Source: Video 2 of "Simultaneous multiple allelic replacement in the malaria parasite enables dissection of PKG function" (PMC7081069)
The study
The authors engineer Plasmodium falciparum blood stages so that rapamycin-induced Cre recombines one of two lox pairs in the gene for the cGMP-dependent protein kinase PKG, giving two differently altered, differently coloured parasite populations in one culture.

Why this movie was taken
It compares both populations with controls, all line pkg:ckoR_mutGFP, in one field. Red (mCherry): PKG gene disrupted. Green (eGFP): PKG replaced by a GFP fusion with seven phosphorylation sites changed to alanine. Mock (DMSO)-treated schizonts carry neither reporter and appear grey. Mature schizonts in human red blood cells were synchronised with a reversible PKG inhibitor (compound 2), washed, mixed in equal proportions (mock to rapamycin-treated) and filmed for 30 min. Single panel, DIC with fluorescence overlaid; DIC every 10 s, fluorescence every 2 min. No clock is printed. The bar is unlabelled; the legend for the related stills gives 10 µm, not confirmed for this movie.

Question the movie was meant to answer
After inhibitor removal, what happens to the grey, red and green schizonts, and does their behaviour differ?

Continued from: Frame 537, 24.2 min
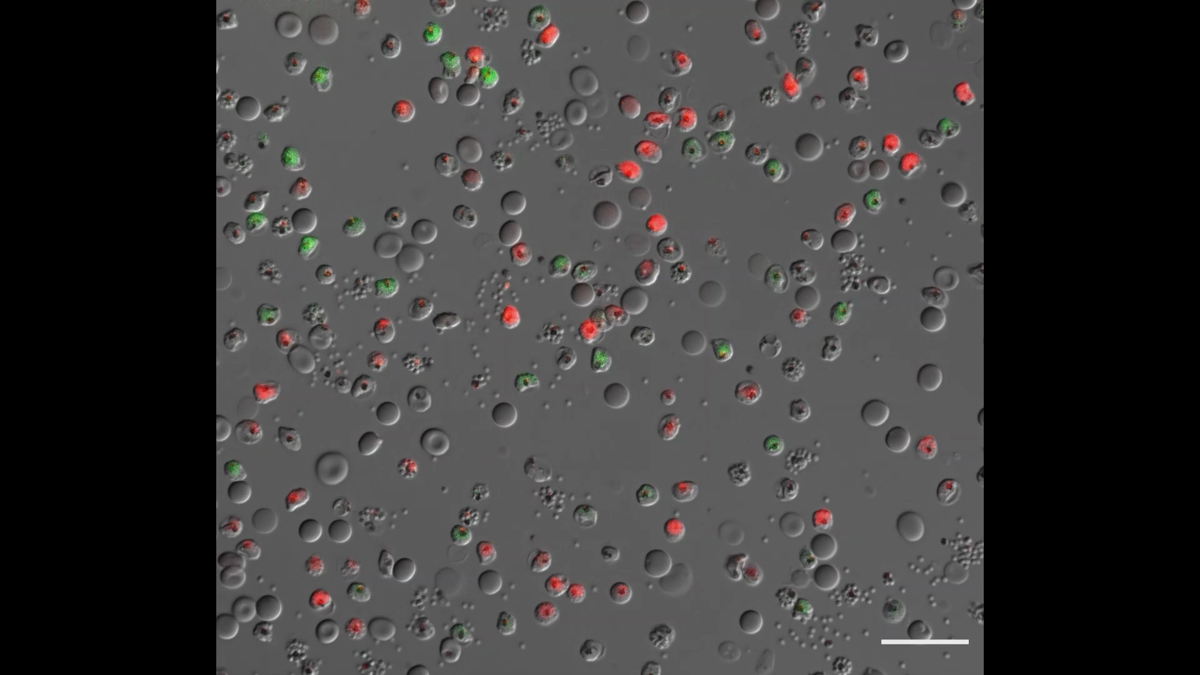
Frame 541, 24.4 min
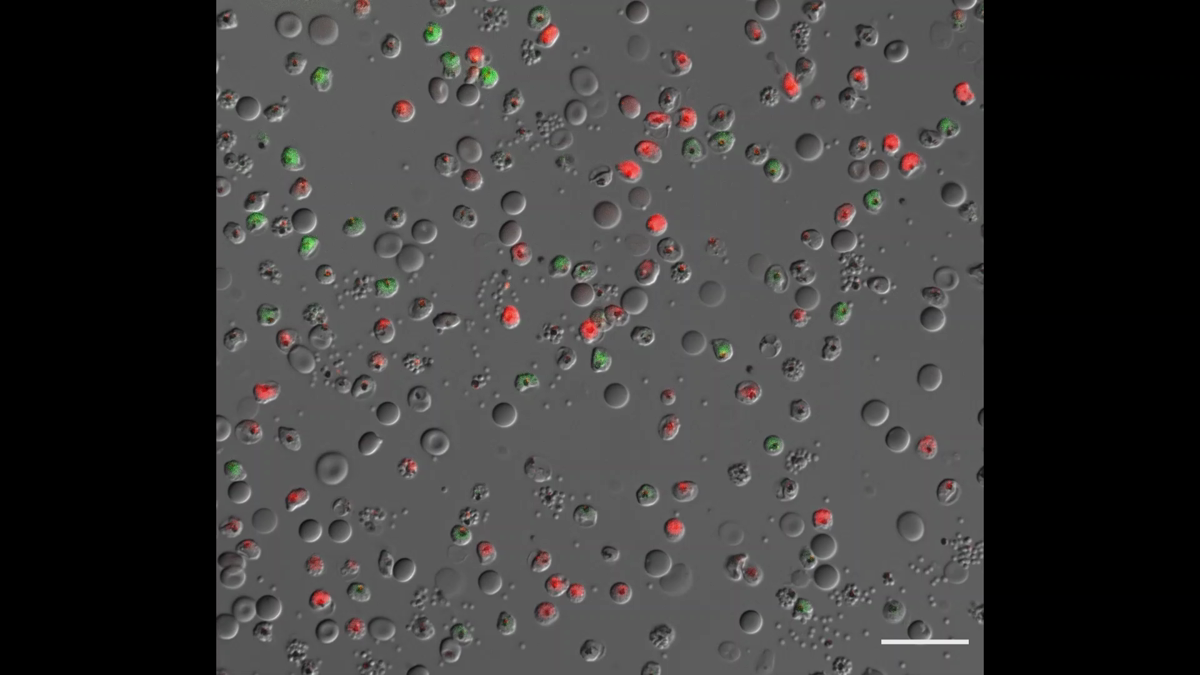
No schizont in any of the three populations visibly ruptures in these few seconds, so the culture is again between bursts. Right of centre, the reporter-negative rosettes stay tight around their pigment, and the elongated brood beside an eGFP schizont keeps the same loose grouping. Free merozoites barely shift, so the spreading that follows membrane failure has become very slow there, probably because merozoites have settled or still adhere to one another.

The mCherry and eGFP schizonts next to these rosettes and broods keep their outlines and their signal. Holding still for so short a time is uninformative by itself, because unruptured reporter-negative parasites are equally still. The contrast between genotypes therefore rests on the bursts accumulated over the preceding 24 minutes, and this interval does not help separate a block from a very long delay in the phosphosite mutant.

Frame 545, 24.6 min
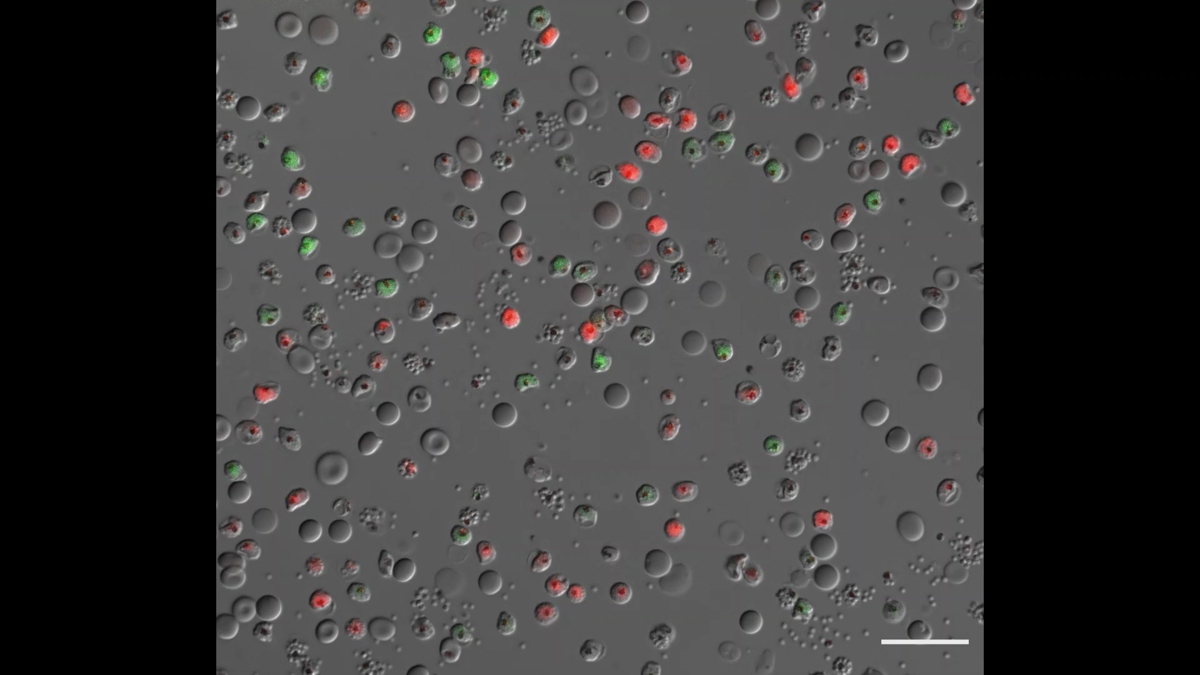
No parasite bursts in this interval. The reporter-negative rosettes right of centre stay tight, the elongated brood beside an eGFP schizont keeps its grouping, and the mCherry and eGFP schizonts around them hold their outlines. The pause therefore adds nothing to the question of block versus long delay.

What changes is mainly the reporter signal, all at once, so this is a fluorescence refresh rather than a burst. Intact parasites dim together: clearly mCherry-positive ones lose about a quarter of their signal and eGFP-positive ones about a sixth. A loss shared by so many parasites that keep their outlines fits photobleaching or a change in acquisition, not leakage of contents or turnover of the fusion protein. mCherry still extends across the parasite body in the intact schizonts.

A spot in the mCherry channel among the scattered merozoites left of centre, above a bright mCherry schizont, disappears while the merozoites barely move. The faint remains of a small parasite right of centre also lose most of their signal, keeping their dark pigment. Both were probably haemozoin signal left over from an older fluorescence image; the first spot had stayed fixed while its brood drifted. Loss of weak mCherry from the second cannot be excluded. Such spots beside free merozoites should not be counted as egress of PKG-null parasites.

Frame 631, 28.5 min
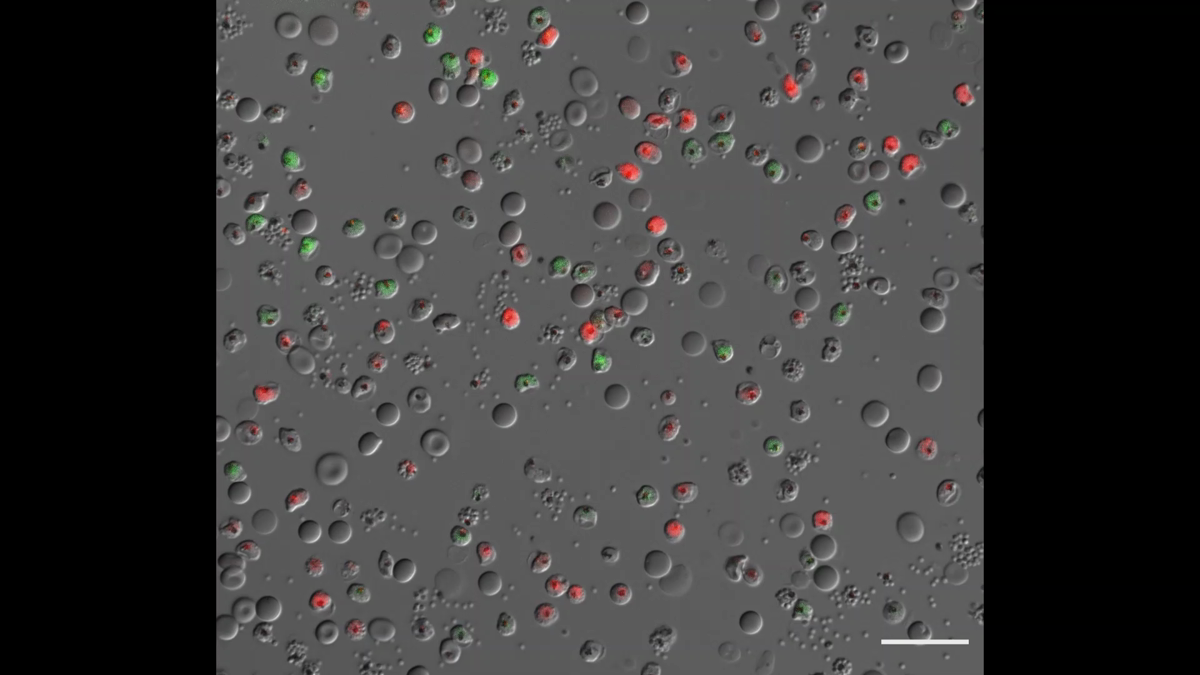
Reporter-negative schizonts are still finishing egress more than 24 min after washout. Between two eGFP schizonts near the left side, one that had become a tight lobed cluster about a minute and a half earlier opens between 24.8 and 25.2 min, then spreads only a little further. Its only mCherry-channel signal is a small spot of the kind seen at pigment, so I read it as haemozoin rather than mCherry. At the upper left corner both steps can be dated in one parasite: it loses its compact outline and becomes a rosette between 24.8 and 25.2 min, holds for about two minutes, and bursts between 27.1 and 27.3 min. Both again suggest vacuole rupture, a pause, then sudden red cell membrane failure.

A large reporter-negative schizont low in the field behaves differently. From about 24.8 min merozoites bulge out on one side, but most stay packed together through 28.5 min. Its membranes have probably opened only in part, or its merozoites still adhere.

The two eGFP schizonts flanking the first burst keep their outlines and signal, so contact with a rupturing neighbour and its released proteases does not open them. No clearly mCherry-positive schizont disperses either. With the movie nearly over, PKG loss and the phosphosite-mutant fusion both look blocked on this timescale, although a delay beyond it, or a defect from the GFP fusion itself, cannot be excluded from this field alone.

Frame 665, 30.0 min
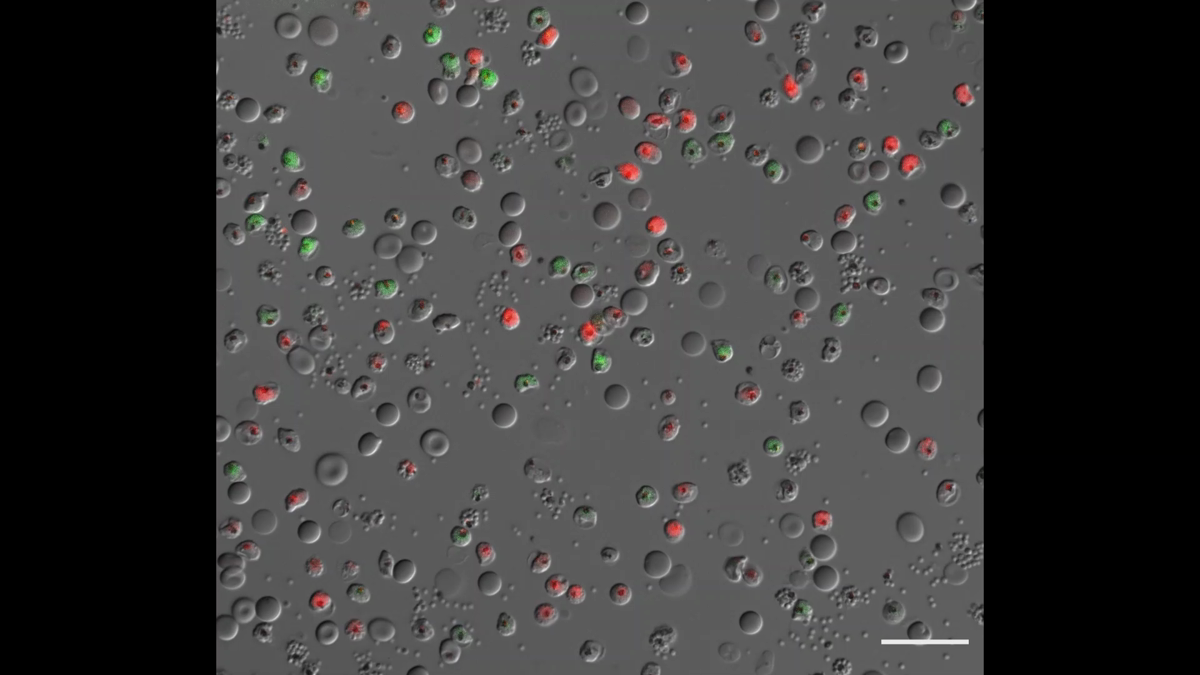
Egress is still starting in at least one late parasite as the movie ends. A rimmed reporter-negative schizont beside an eGFP schizont, right of centre, keeps its clear red cell space until 29.6 min and is a lobed cluster by 30.0 min. That probably marks its vacuole rupture, with release not yet reached. Reporter-negative broods otherwise mainly relax further, and I see no new burst that can be dated securely.

A host cell also changes: a smooth, apparently uninfected red cell in the lower left loses most of its contrast between consecutive images near 28.6 min and stays as a faint disc. It has most likely lysed, because losing haemoglobin lowers the refractive contrast that DIC detects. No merozoites spill out, so this is not egress. Membrane damage from a failed invasion or from handling could explain it, but no attack is resolved.

The movie ends with clearly mCherry- and eGFP-positive schizonts still unopened, beside many scattered reporter-negative broods. Over this recording, egress therefore tracks unmodified PKG. The eGFP result suggests the phosphosite-mutant fusion cannot support timely egress. This field lacks an unmutated PKG-GFP control, but in the paper's companion movie many PKGsynth_GFP schizonts release merozoites while mCherry ones stay trapped, so the tag alone is an unlikely cause.

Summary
Mature *P. falciparum* schizonts held by compound 2 resume egress when the inhibitor is removed. From other work, PKG triggers calcium release and SUB1 discharge; the vacuole ruptures, then the red cell membrane, freeing merozoites [PMC3649973, PMC5500368]. This movie shows only the outcome, not the signalling.

At 0.0 min most parasites of all three populations are enclosed or clustered. Reporter-negative schizonts then burst asynchronously: just before 2 min, at about 5 and 7 min, in a run from 8 to 12 min, at about 13, 19 and 23 min, and at about 25 and 27 min. Several show two steps: the red cell rim suddenly gives way to a cluster of distinct merozoites, probably vacuole rupture, then the cluster scatters after a pause of up to nearly 3 min. Some stop at the cluster stage or open gradually. Merozoites spread slowly from the pigment, and no invasion is resolved. Roughly fifty mCherry and at least twenty clearly eGFP-positive parasites show no dispersal by 30.0 min, even beside bursting neighbours. Some reporter-negative parasites also remain unopened.

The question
After inhibitor removal, many reporter-negative schizonts egress, whereas no clearly mCherry- or eGFP-positive schizont visibly releases merozoites or makes the rim-to-cluster change. The difference is clear: compare 0.0 with 7.6, 16.1, 24.4 and 30.0 min. Genotype is best read before rupture, because dispersed merozoites look almost unlabelled even in the companion movie of GFP-positive parasites. PKG loss and the GFP-tagged phosphosite mutant look alike here.

The mechanism is only partly answered. In the companion movie PKGsynth_GFP schizonts do egress, so the tag alone is an unlikely cause, though that was a separate recording. A short delay is also unlikely: control schizonts in another line burst on average 13.7 min after compound 2 washout [PMC5500368]. A longer delay cannot be excluded. The fluorescence overlay visibly changes only near 7.6, 16.1 and 24.6 min, with signal falling across intact cells, probably by bleaching. The file holds about 112 distinct images, which would span only about 19 min at the stated 10 s spacing, so times and durations are approximate; the order of events is not affected. Weak and pigment signals leave a few genotypes uncertain.

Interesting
1. Several mCherry parasites are lobed from 0.0 min and never scatter. They may be segmented schizonts in collapsed host cells, or may have lost the vacuole membrane without PKG. The persistence is clear, the cause uncertain. Labelled vacuole and red cell membranes, entry of fluorescent phalloidin, SUB1 processing assays and electron microscopy would distinguish these.

2. Some reporter-negative rosettes stay tight for many minutes after losing their rim, and released broods often remain around their pigment through 30.0 min. Merozoites may adhere to each other or be held in partly ruptured membranes; in other work, parasites lacking SERA5 rupture too early and leave such clusters [PMC5500368]. I am confident of the clustering, not its cause; gentle flow, membrane dyes and surface-protein staining could test it.

3. An apparently uninfected red cell loses contrast near 28.6 min and leaves a faint disc. Lysis is likely; whether a merozoite caused it is a guess. Higher-magnification imaging with a soluble red cell dye, comparing cells with and without merozoites or invasion inhibitors, would test this.

